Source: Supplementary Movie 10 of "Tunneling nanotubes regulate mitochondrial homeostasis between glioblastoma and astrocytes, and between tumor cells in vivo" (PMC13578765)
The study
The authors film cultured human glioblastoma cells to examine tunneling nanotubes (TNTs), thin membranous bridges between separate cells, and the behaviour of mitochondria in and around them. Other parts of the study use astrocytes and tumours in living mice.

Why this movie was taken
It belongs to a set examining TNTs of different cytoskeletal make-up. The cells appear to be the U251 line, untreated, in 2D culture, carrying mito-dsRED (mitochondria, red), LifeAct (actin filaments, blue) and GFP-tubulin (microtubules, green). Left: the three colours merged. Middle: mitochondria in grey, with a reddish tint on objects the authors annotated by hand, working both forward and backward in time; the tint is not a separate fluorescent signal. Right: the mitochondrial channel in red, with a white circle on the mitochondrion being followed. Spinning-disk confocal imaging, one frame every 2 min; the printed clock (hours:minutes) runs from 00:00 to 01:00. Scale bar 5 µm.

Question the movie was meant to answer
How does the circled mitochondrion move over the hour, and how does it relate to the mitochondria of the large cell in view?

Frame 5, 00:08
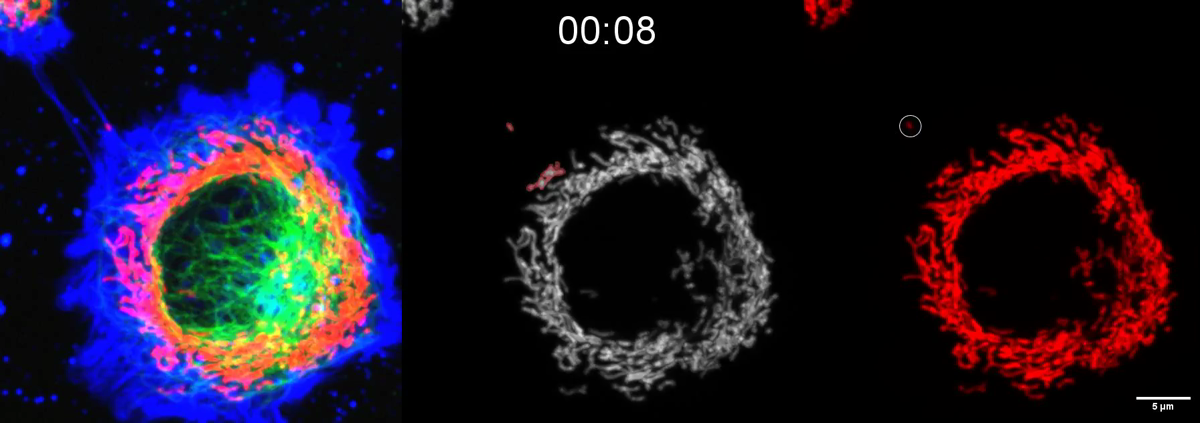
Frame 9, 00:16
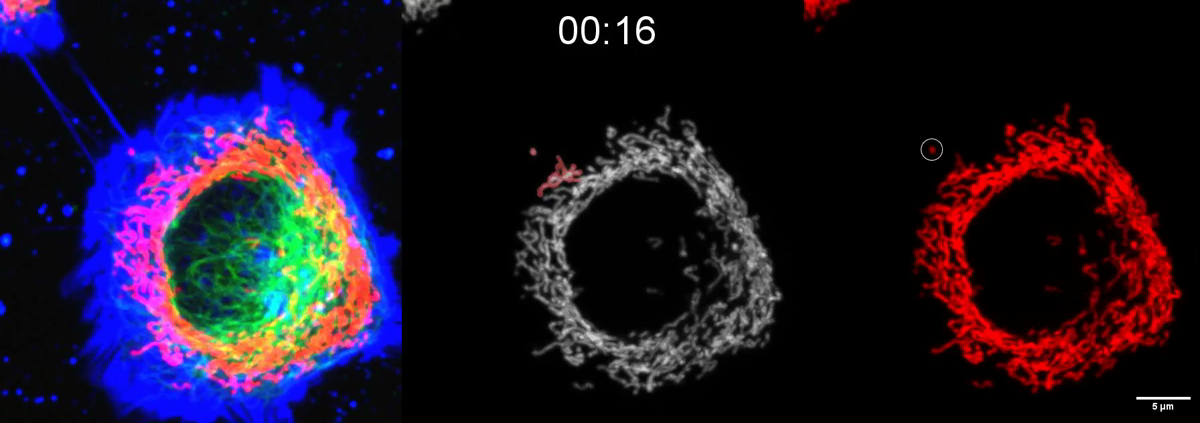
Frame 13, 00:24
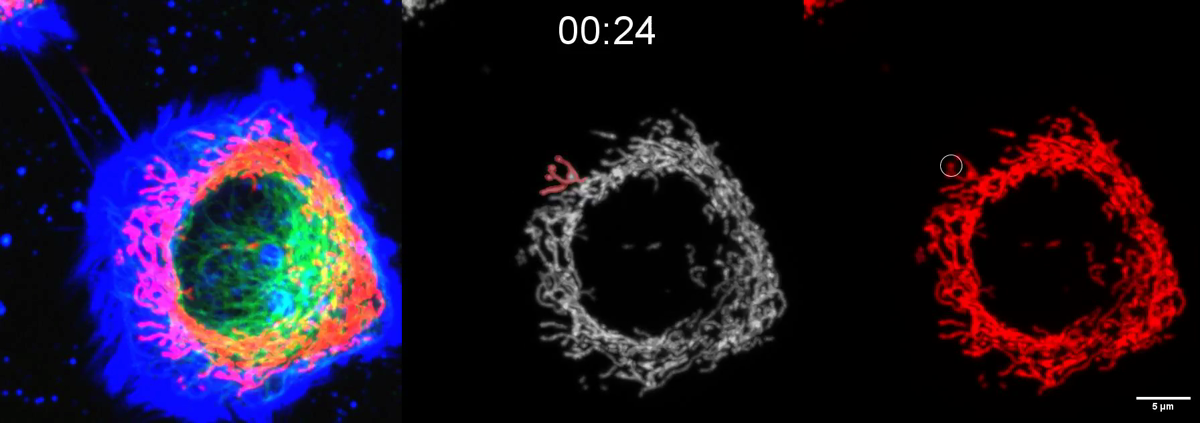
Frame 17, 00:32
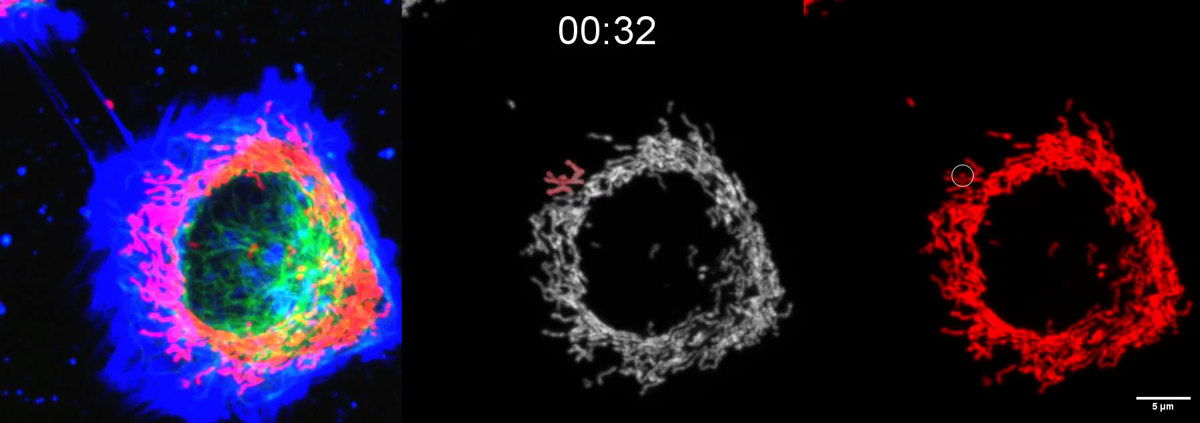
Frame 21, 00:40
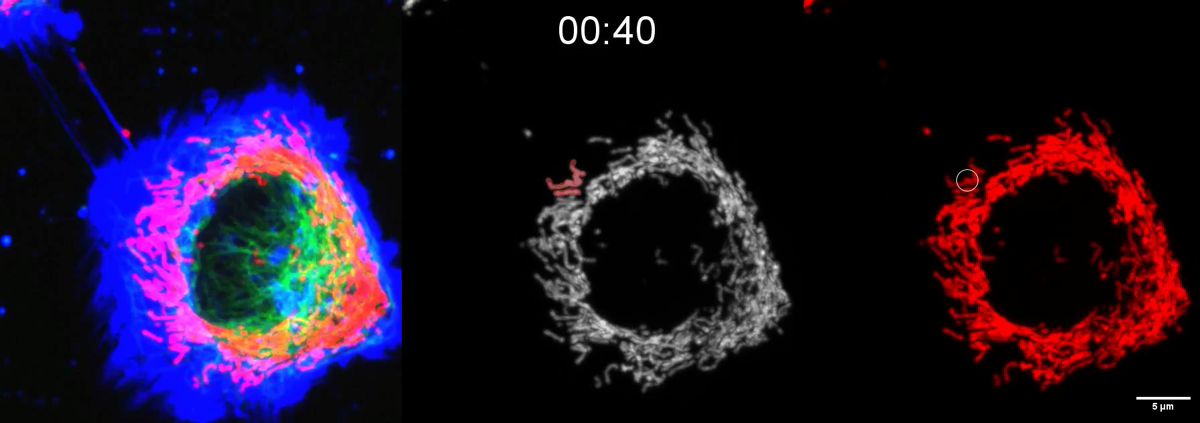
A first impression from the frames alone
First cargo meets microtubules and enters; second finds none resolved and halts at the mouth. Seen: fine GFP-tubulin filaments already point at the bridge base at 00:08, and overlap the first organelle by 00:16 as it goes in. The second organelle slows from about 00:40 and sits at the mouth to 01:00 with no filament resolved nearby. Inference: handover from actin to the recipient's microtubules may gate entry, so the recipient, not only the tube, would decide which cargo is accepted. Caveats: only two organelles, GFP-tubulin dims over the hour, and LifeAct becomes denser at the margin, so a physical barrier is an equal alternative.

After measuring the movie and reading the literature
Stalled mitochondrion does not prove microtubule gating
In one recording, the first mitochondrion met the receiving cell's microtubules and went in while the second stopped about 2 µm short of them, but two more mitochondria also stopped in mid-bridge and the field as a whole slowed, so these two cargoes cannot show that microtubules decide entry.

No test that would establish microtubule gating exists in these data: there is one tube, four cargoes, no perturbation, and the label fades. The first reader proposed that a mitochondrion crossing an actin-only bridge enters when the receiving cell's microtubules reach the mouth, and halts when they do not.

The raw contrast is largely real. The first mitochondrion is 1.7-1.9 µm from a resolved microtubule at 00:08 and touches one by 00:12-00:14. The second ends 1.4-2.2 µm short of any. Tubulin fades, but thin filaments near the rim stay visible. The rim changes too: actin spreads about 2 µm outward while the microtubule front recedes about 4 µm, widening the microtubule-free zone from about 0.7 to 3 µm.

The inference does not follow. The first mitochondrion had reached the actin margin with microtubules still 1.7-2.5 µm away, and its speed was unchanged by contact, 0.33 µm/min before and after (n = 1). The second slows gradually, from 0.46 to 0.18 µm/min, starting outside the margin, and is still only in the last minutes, 0.6-0.9 µm inside. Of the three late mitochondria, all stop, two of them in the open bridge 6-9 µm from the mouth. Three of three cells measured lose about 54-72% of their frame-to-frame mitochondrial change, with little loss of red signal; four regions in two other movies show no comparable fall.

A general slowdown is my leading account, at about even odds. Against it, the second mitochondrion moved fastest when the network had already slowed, and began to slow about 10 minutes before the mid-bridge ones stopped. An actin barrier and tube-level traffic or tension remain open; gating is the least favoured. The cause of the slowing is untested.

Movie 7 is the same recording as Movie 10 with different cells and dyes in its legend, so it is no replicate and the labels are uncertain. The four independent movies opened do not test gating: Movie 6's overlay hides tubulin, and Movies 8, 11 and 12 are listed as microtubule-based.

In the passages read, the paper describes fusion but not the second halt or microtubules at the mouth; its figures were not available to me. Stop-and-go mitochondria and a microtubule contribution in nanotubes are known. My searches found no paper testing recipient microtubules as an entry gate.

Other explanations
1) Dense actin rim as a barrier. FOR: cargo 2 slows on approach and ends 0.6-0.9 µm inside a widened rim (saturated share of panel 0.04 to 0.17-0.18). AGAINST: slowing begins about 1 µm outside; 2 of 3 resting cargoes lie in the open tube. Saturation means actin density cannot be measured. About 20%.
2) Tube-level traffic or tension. FOR: cargoes 2-4 share one tube and all stop. AGAINST: cargo 3 and 4 stop by about 00:50-00:52, before cargo 2 is fully still, which is not a simple queue; the cells' networks slow too. About 15%.
3) MT gating by handover. FOR: 2 of 2 cargoes that reached the rim fit (one with MT contact entered, one without did not); the MT front recedes as the rim widens; Movie 8 cargo enters through a mouth with MTs. AGAINST: no speed change at contact (n = 1), margin reached before contact, 2 of 4 cargoes stop in mid-tube. As main cause about 10%. That the last leg to the network uses MTs is plausible but untested.
4) Others or unknown about 5%. Separately, a single MT near cargo 2 may be unseen (about 15%, overlapping with the above).

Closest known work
Nearest opened: PMC11011538 (Halász 2024, passages read): mitochondria in B-lymphoma nanotubes move in a saltatory way with stops; nocodazole slows them (28.2 to 21.1 nm/s); docking motors proposed. Same: pausing cargo, joint actin and MT use. Differs: MTs within the tube, not at the recipient's mouth. Left as new: only the widening MT-free rim at one mouth beside one halted cargo, with no causal test.
PMC4572865 (Wang and Gerdes 2015, passages read): MTs polymerise into TNTs from the stressed cell, not from the untreated partner. Differs: no test of entry at the recipient's MTs.
PMC13578765 (source, opened): same recording; fusion and active transport, no gating found.
Abstracts only, not opened: PMC9065997 (Myo19 moves mitochondria on actin), PMC8077471 (motor review), PMC11853634 (imaging-induced mitochondrial phenotype).

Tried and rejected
Rejected: GFP fading as the whole cause of the MT gap (thin MTs visible beside it, several thresholds). Not found: a speed change of cargo 1 at MT contact (n = 1). Rejected: Movie 7 as a replicate. Rejected: late drift as the cause of slowing (debris landmark moves under 1.5 px after frame 10). Not used: cargo 1's 0.94 µm/min at frame 2, since the field jumps about 10 px there. Movie 6 green unusable. Withdrawn after rechecking: my earlier 65% for the general slowdown, because cargo 2 ran fastest when the network had already slowed.

